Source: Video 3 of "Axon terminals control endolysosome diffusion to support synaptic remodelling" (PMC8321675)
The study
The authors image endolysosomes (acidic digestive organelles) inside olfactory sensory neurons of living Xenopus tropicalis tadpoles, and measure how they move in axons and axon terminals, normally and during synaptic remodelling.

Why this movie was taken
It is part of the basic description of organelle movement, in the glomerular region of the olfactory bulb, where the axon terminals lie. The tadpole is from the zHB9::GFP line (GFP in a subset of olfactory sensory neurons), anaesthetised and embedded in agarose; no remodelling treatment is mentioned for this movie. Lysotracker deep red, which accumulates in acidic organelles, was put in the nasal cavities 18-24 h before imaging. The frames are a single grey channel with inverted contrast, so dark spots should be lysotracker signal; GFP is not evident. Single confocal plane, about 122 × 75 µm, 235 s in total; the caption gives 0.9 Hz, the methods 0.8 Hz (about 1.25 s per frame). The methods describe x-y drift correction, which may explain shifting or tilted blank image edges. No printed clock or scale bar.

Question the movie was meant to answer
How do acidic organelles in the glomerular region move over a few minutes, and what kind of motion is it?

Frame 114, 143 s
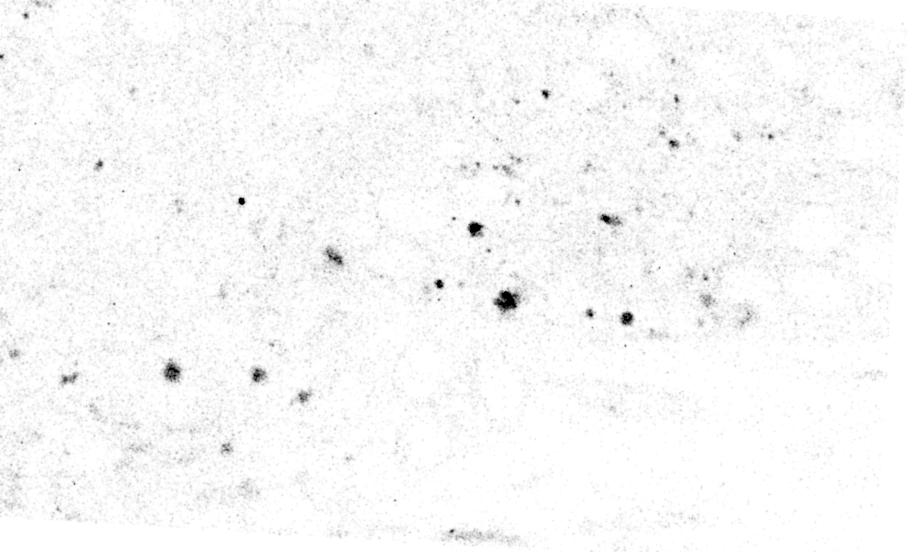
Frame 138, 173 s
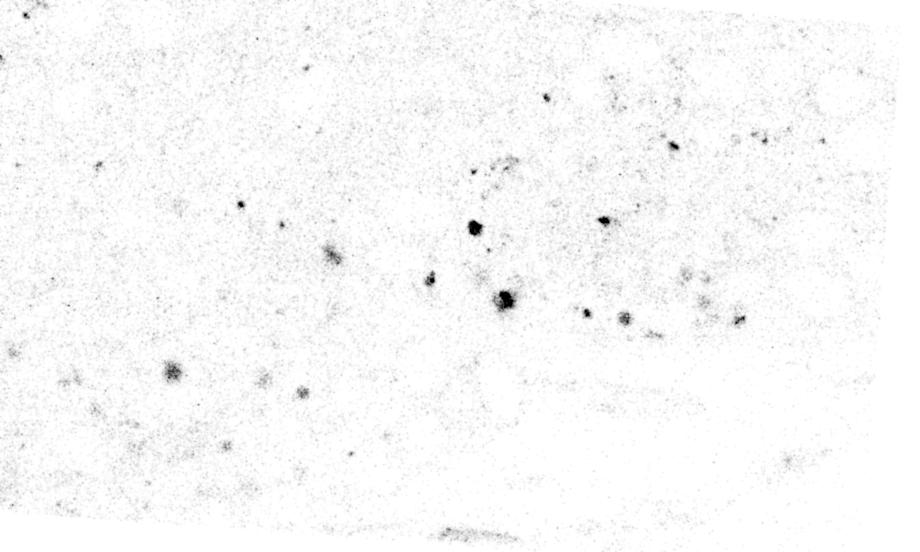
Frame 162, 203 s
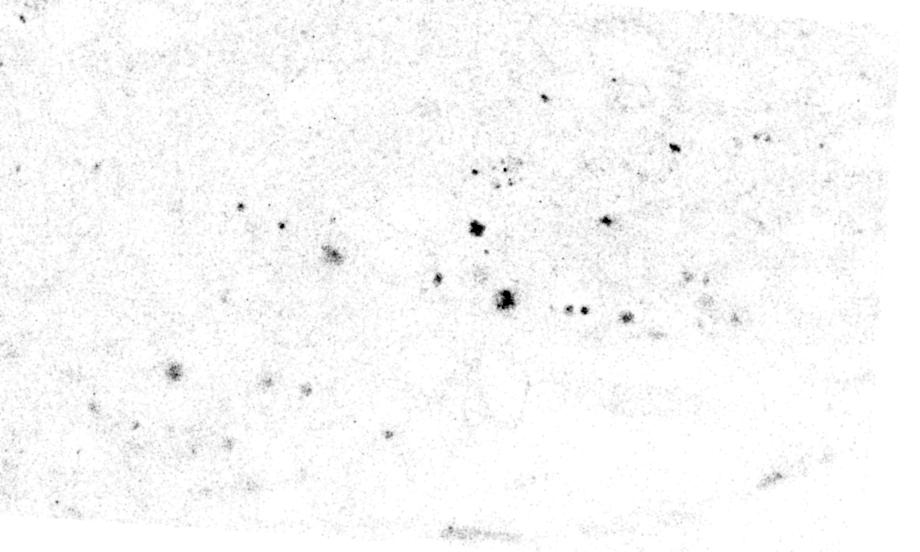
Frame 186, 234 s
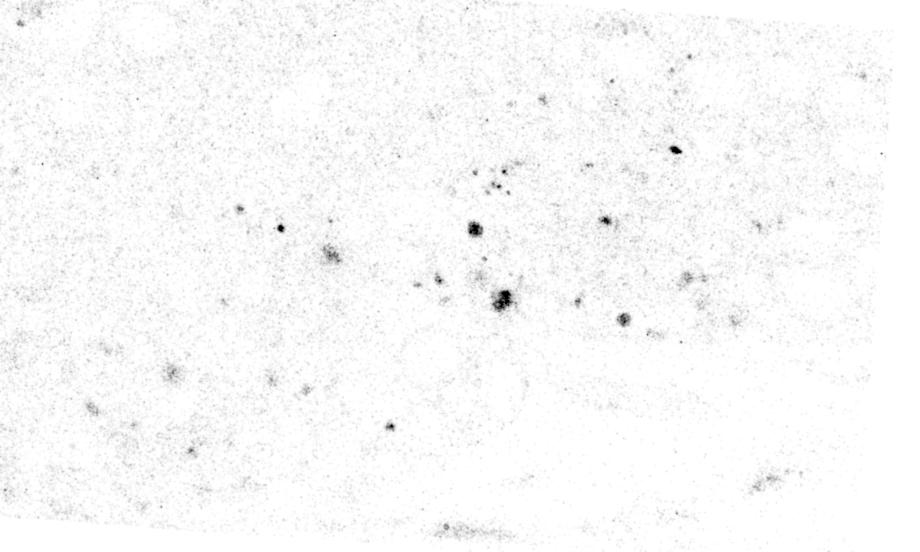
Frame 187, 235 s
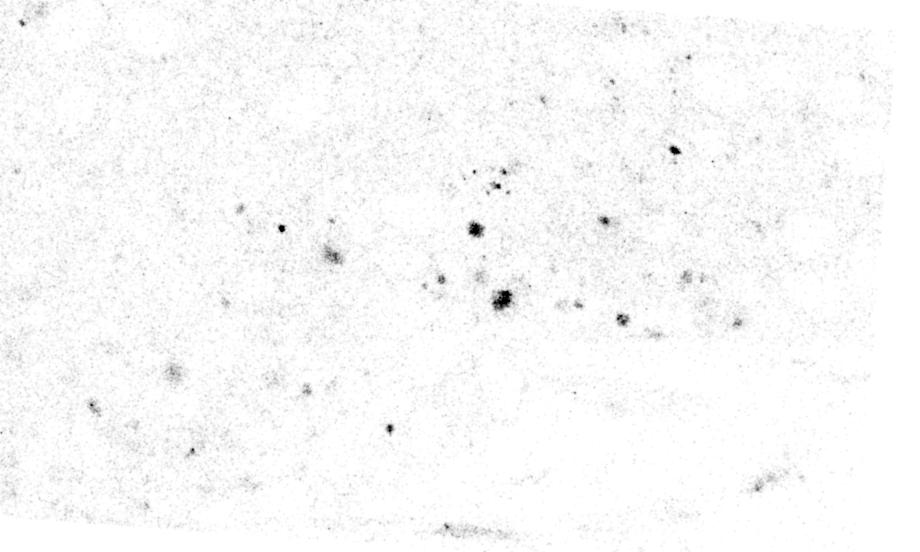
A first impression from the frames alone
A diffuse, weakly labelled cloud appears beside the lobed cluster late in the movie and persists. Seen: from about 167-173 s a hazy patch roughly 2.5-3 µm across is visible beside the lobed cluster. It stays at nearly the same place in most close-ups to 235 s. It is not evident at 140-160 s, when the same spot looks like background. The notes do not mention it. Small organelles here usually sharpen and blur within 10-20 s, whereas this patch lasts more than 60 s and never sharpens. Inference: a large acidic body may be approaching the plane from depth. More unusual possibilities are a phagosome or swelling that is newly acidifying, or dye escaping from the lobed cluster into a bounded compartment, since the cluster weakens over the same period.

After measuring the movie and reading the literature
Late hazy spot: probably focus drift, not event
A faint round haze really does appear beside a bright cluster of acidic organelles late in the movie; with no depth recording its cause is untested, but bodies elsewhere in the movie blur in a similar way as they leave view, so slow slippage of the imaging plane is the likeliest cause.

The deciding test cannot be run: the movie is a single plane with one dye and no depth recording. What follows separates what is seen from what is inferred.

Seen: one round, weakly labelled haze in one movie. Absent through frame 125, it rises between the two large bodies of the glomerular field over about 19 s, half-way at frame 137 (171 s), while control regions stay flat or decline. It remains to the end. Its half-maximum width is about 1.7 µm. It does not hold steady: its total signal falls by nearly half and partly recovers. It narrows slowly, from a sigma of 6.4 to 4.8 pixels, without becoming crisp.

Inferred: an acidic body, or small group, came partly into the section. An isolated body at lower left goes from compact to hazy between frames 101 and 135, and ends with a radial profile close to that of the patch. When ten fading bodies were followed, four broadened as they dimmed, including that one. The faint texture around the patch changes steadily, and only X-Y drift was corrected. In Video 4 both bodies examined spread as they fade.

The same follow-up also counts against a simple account. Six of the ten faders do not clearly broaden. Of twelve spots first listed as late arrivals, five had only moved; among the seven true arrivals, the patch is the only one that stays hazy. There is also no sudden change of plane when it appears. I therefore put focus drift at about 75%, lower than those similarities alone would suggest.

A compartment acidifying in place remains possible, about 15%: the rise is fairly fast and nothing is seen approaching. Its later fall and recovery, and the similar look of the defocused body, weigh against it. Dye leaking from the lobed cluster is unlikely: the cluster dims from the first frame, more slowly while the haze rises, and no bridge joins them. The cluster is saturated, so the budget cannot be balanced exactly.

The passages of the paper that I read do not mention the patch, though an unmarked smudge lies there in Fig 2C; Figs 3 and 7-9 plot motion, size and transport. The nearest paper that I opened describes depth motion altering apparent brightness in brain imaging (PMC7318612). What remains new is one unexplained example, useful mainly as a caution for reading intensity in single-plane movies.

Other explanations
1. A stationary compartment that newly acidifies or swells (phagosome, autolysosome), about 15%. For: fixed place, 19-s rise, no visible approach, no local plane jump, the only persistently hazy arrival of 7. Against: its signal falls by about 45% and partly recovers, width narrows, and a defocusing body has a similar profile. Not excluded.
2. Arrival or dispersal of a loose group of small organelles in the plane, about 8%. For: dark grains are visible within the patch in late frames, and a Video 4 body resolves into granules. Against: no arriving particles were seen in five-frame averages.
3. Dye escaping from the lobed cluster into a bounded compartment, about 2%. Against: cluster loss begins at frame 1 and is slower during the rise; no bridge seen. Saturation prevents an exact budget.
4. Noise, display scaling, duplicated frames or bleaching: very unlikely; control regions decline as the patch rises, and no frame is repeated.

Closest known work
PMC7318612 (opened), nearest: z-motion makes regions brighter or dimmer as they move in or out of focus in mouse two-photon imaging. Same kind of apparent signal change; differs in species, probe, microscope and fast behavioural motion. Left as new: only this one unremarked example.
PMC8321675 (source, opened): same movie, tracks puncta; patch not discussed.
PMC12776041 (opened): in axons of cultured neurons, v-ATPase assembly goes with acidification and LysoTracker labelling of retrograde vesicles. It makes local acidification plausible, but concerns moving vesicle populations; the passages read show no single large body switching on.
PMC4553390 (opened): zebrafish microglia take up injured neurons within 20-30 min, with a structure of about 10 µm; larger and slower, no acid dye match.
PMC9674339 (keyword search only): microglial efferocytosis; no match for lysotracker or acidification.

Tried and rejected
Counting late-on (12) and late-off (about 40) spots at fixed positions is withdrawn as evidence: following them showed 5 of the 12 late-on spots were present throughout and merely drifted. A general rule that fading bodies broaden failed in 6 of 10. High display gain hid the haze because it brightens this inverted image. Whole-field lag correlation was uninformative (about 0.95). A growing precursor was rejected: template amplitude is flat from frame 1 to 120. Transfer from the cluster was rejected by slopes. Searches found no report of a comparable haze.

